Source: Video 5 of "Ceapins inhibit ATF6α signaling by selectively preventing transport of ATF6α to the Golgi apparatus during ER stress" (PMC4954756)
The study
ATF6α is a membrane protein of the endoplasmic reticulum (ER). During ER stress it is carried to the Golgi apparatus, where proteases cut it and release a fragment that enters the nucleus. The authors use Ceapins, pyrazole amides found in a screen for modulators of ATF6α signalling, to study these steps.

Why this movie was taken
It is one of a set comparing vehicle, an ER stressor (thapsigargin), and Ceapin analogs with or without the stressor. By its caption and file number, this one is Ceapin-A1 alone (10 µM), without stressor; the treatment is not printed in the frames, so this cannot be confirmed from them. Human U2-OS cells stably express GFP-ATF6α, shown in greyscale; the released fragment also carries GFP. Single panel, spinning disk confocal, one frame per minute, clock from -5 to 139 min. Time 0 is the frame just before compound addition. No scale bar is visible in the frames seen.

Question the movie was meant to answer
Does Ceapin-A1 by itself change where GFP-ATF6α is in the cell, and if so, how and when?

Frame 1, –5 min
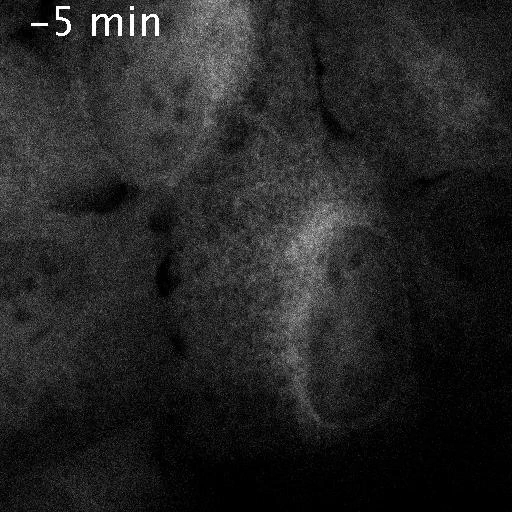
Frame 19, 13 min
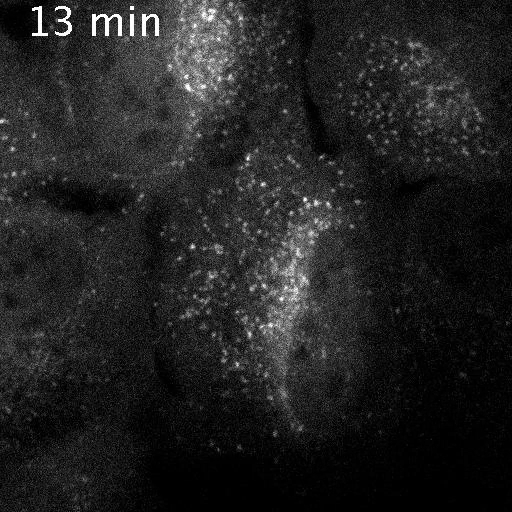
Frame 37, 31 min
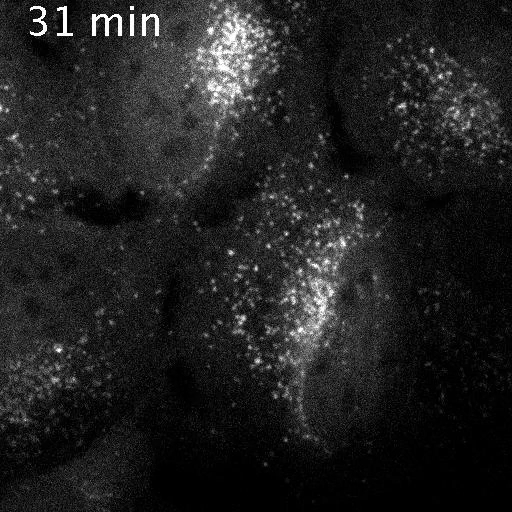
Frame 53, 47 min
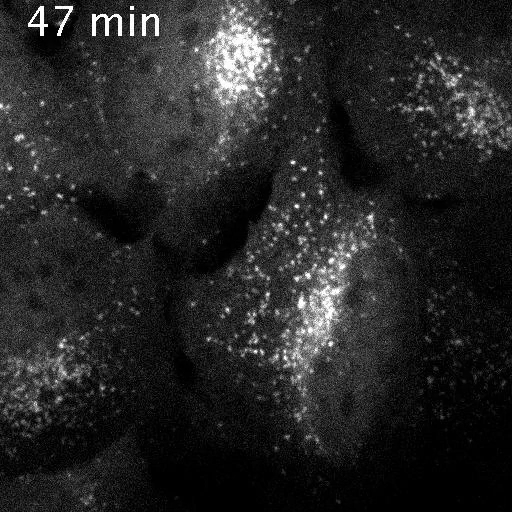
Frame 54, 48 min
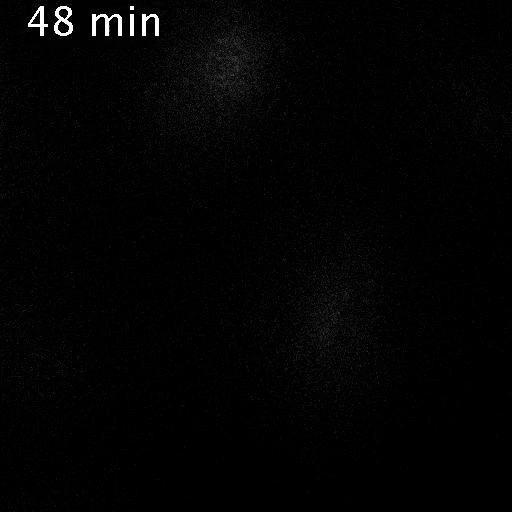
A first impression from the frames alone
ATF6α collapses from diffuse ER into many foci within minutes, in several cells together, without stressor. Seen: GFP-ATF6α is diffuse at 4 min. Foci appear at 5 min in three cells, are distinct by 7 min and sharpen to about 25 min, while the haze thins and total signal changes little. Inference: a pre-existing membrane protein is being captured at many sites, with no lag for synthesis or signalling. A capture this fast on unstressed ATF6α means the compound does not need the stress-activated form. Later work on ABCD3 tethering fits, but this movie has no second marker. The treatment is known from the caption only.

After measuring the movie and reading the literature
Drug clusters ATF6α within minutes without stress
About five minutes after a drug is added to cells given no stressor, a tagged ER membrane protein gathers from an even haze into many bright dots, which the source paper already shows and a 2019 paper explains as docking onto peroxisomes.

ATF6α sits in the ER membrane until stress sends it to the Golgi. The question was whether a Ceapin alone gathers it into dots within minutes, and what that means.

What the pixels cannot test comes first. There is no second marker, so these movies cannot identify the capture sites or show that they existed beforehand. Two attempts, following positions back in time and counting spots, failed their own positive controls. An earlier argument from a flat spot number is withdrawn: it depends on the threshold.

The observation holds in 3 of 3 named cells. GFP-ATF6α is diffuse at 3-4 min and spotted at 5; granularity rises 2.1 to 2.5 fold, with noise-corrected half-rise at 6-7 min. Three other regions follow at 8-9 min. Haze thins in 2 of 3 cells only, and the third brightens. The field drifts about 64 pixels in the same minutes, but vehicle cells drift as far and 0 of 2 form early foci.

It repeats in 3 of 3 other Ceapin movies opened without stressor. A7 acts at 5 min in 3 of 3 boxed cells. A1 acts at 1-2 min in 5 of 5 boxed cells of the washout movie, and its foci leave after washing. Cells pretreated with cycloheximide also form them. Stressor alone gives no early scattered foci in 3 boxed cells, though slow perinuclear gathering also raises the index from 15-23 min. The lag in this movie is therefore probably compound delivery (inference).

The interpretation is supported: neither new protein nor an added stressor is needed. That the stress-activated form is unnecessary is an inference here; the 2019 paper strengthens it, since cytosolic residues 2-90 suffice for foci, ABCD3 and PEX19 are required, and A7 joins the purified proteins. Peroxisomes as the sites at minute 5 remain an extension from cells fixed at 30 min.

None of this is new. Figure 1M shows this very field at 0, 5, 30 and 90 min. The text states rapid foci, foci without stress, capture, reversibility and the cycloheximide result. Figure 1 supplement 2 has the inactive analog and supplement 3 has A7 at 5 min. The paper's oligomer model was overtaken by the tether.

Two cautions: endogenous ATF6α is already punctate and unchanged by A7, so the claim covers tagged protein only; and the stated dose differs, 5 µM in the figure and 10 µM for the video.

Verdict: real, repeated, correctly read, already published with a later mechanism. Only the per-minute numbers are left.

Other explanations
1. Focus or drift artefact at addition (<2%). For: large drift in the same minutes. Against: 0 of 2 vehicle cells form early foci under equal drift; foci persist and then leave on washout.
2. ATF6α self-oligomerisation with no organelle dock, the source paper's 2016 model (about 5% as main cause). For: Figure 7; nothing in these movies excludes it, because my spot counts are uninformative. Against, from print: need for ABCD3 and PEX19, and foci of ATF6α(2-90) without lumenal domain.
3. Mild stress, Golgi arrival or ER exit sites (about 2%). For: the index also rises under stressor alone by 20-30 min (1.17, 1.18, 1.60x). Against: that rise starts at 15-23 min and is perinuclear; source Figure 3 shows foci apart from giantin and Figure 6 apart from exit-site markers.
4. New synthesis or slow signalling (<2%). Against: cycloheximide movie; 1-2 min onset in 5 of 5 cells of Video 8.
5. The 5-min lag reflects the binding reaction (about 10%). Against: Videos 8 and 13 start at 1-2 min. Delivery, mixing or cooling is more likely but was not tested.

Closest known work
PMC4954756 (source, opened): the same finding in the same field; lacks only a per-minute curve.
PMC6588346 (eLife 2019, opened by passages), nearest other paper: Ceapins tether the ATF6α cytosolic domain to peroxisomal ABCD3. Same foci, with mechanism; differs in fixed cells at 30 min rather than minute-scale live imaging in the passages read.
PMC4954757 (companion screen; abstract only, not opened): selectivity of Ceapins for ATF6α.
Left as new: only per-minute numbers for onset and half-rise.

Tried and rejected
Flat spot number as evidence for fixed docks: withdrawn. At threshold 14 the central-cell count is 230 at 6 min and 186-222 at 15-31, but at threshold 28 it goes 57 at 5 min, 111 at 6, about 150-165 by 15-25. Injecting 100 synthetic spots raised the count by only 3-7 in that cell and -2 to 4 in the right cell, so the counter cannot register added spots there.
Site-memory test: asked whether foci positions were bright before onset. Little signal up to 1 min (main z 0.1-1.5; 2.7-4.6 at 2-4 min), but it also loses plainly visible foci (z 46 at the reference frame, 13 one minute later, 1 at three minutes). Uninformative.
First per-cell script: false 1-min onset in the upper cell from shifted image edges, then a crash; replaced by a check.
Vehicle half-rise of 2 min in a check is noise about a near-zero plateau (index 0.02-0.08 against 0.2-0.3 with Ceapin).
Index spike at clock 0 in Videos 8 and 13 (frame 4): in Video 13 it is the printed label 'Ceapin-A1', with diffuse cells beneath; Video 8 presumably the same, not viewed. 'PBS' and 'Media' labels likewise raise the index at the wash in Video 13.

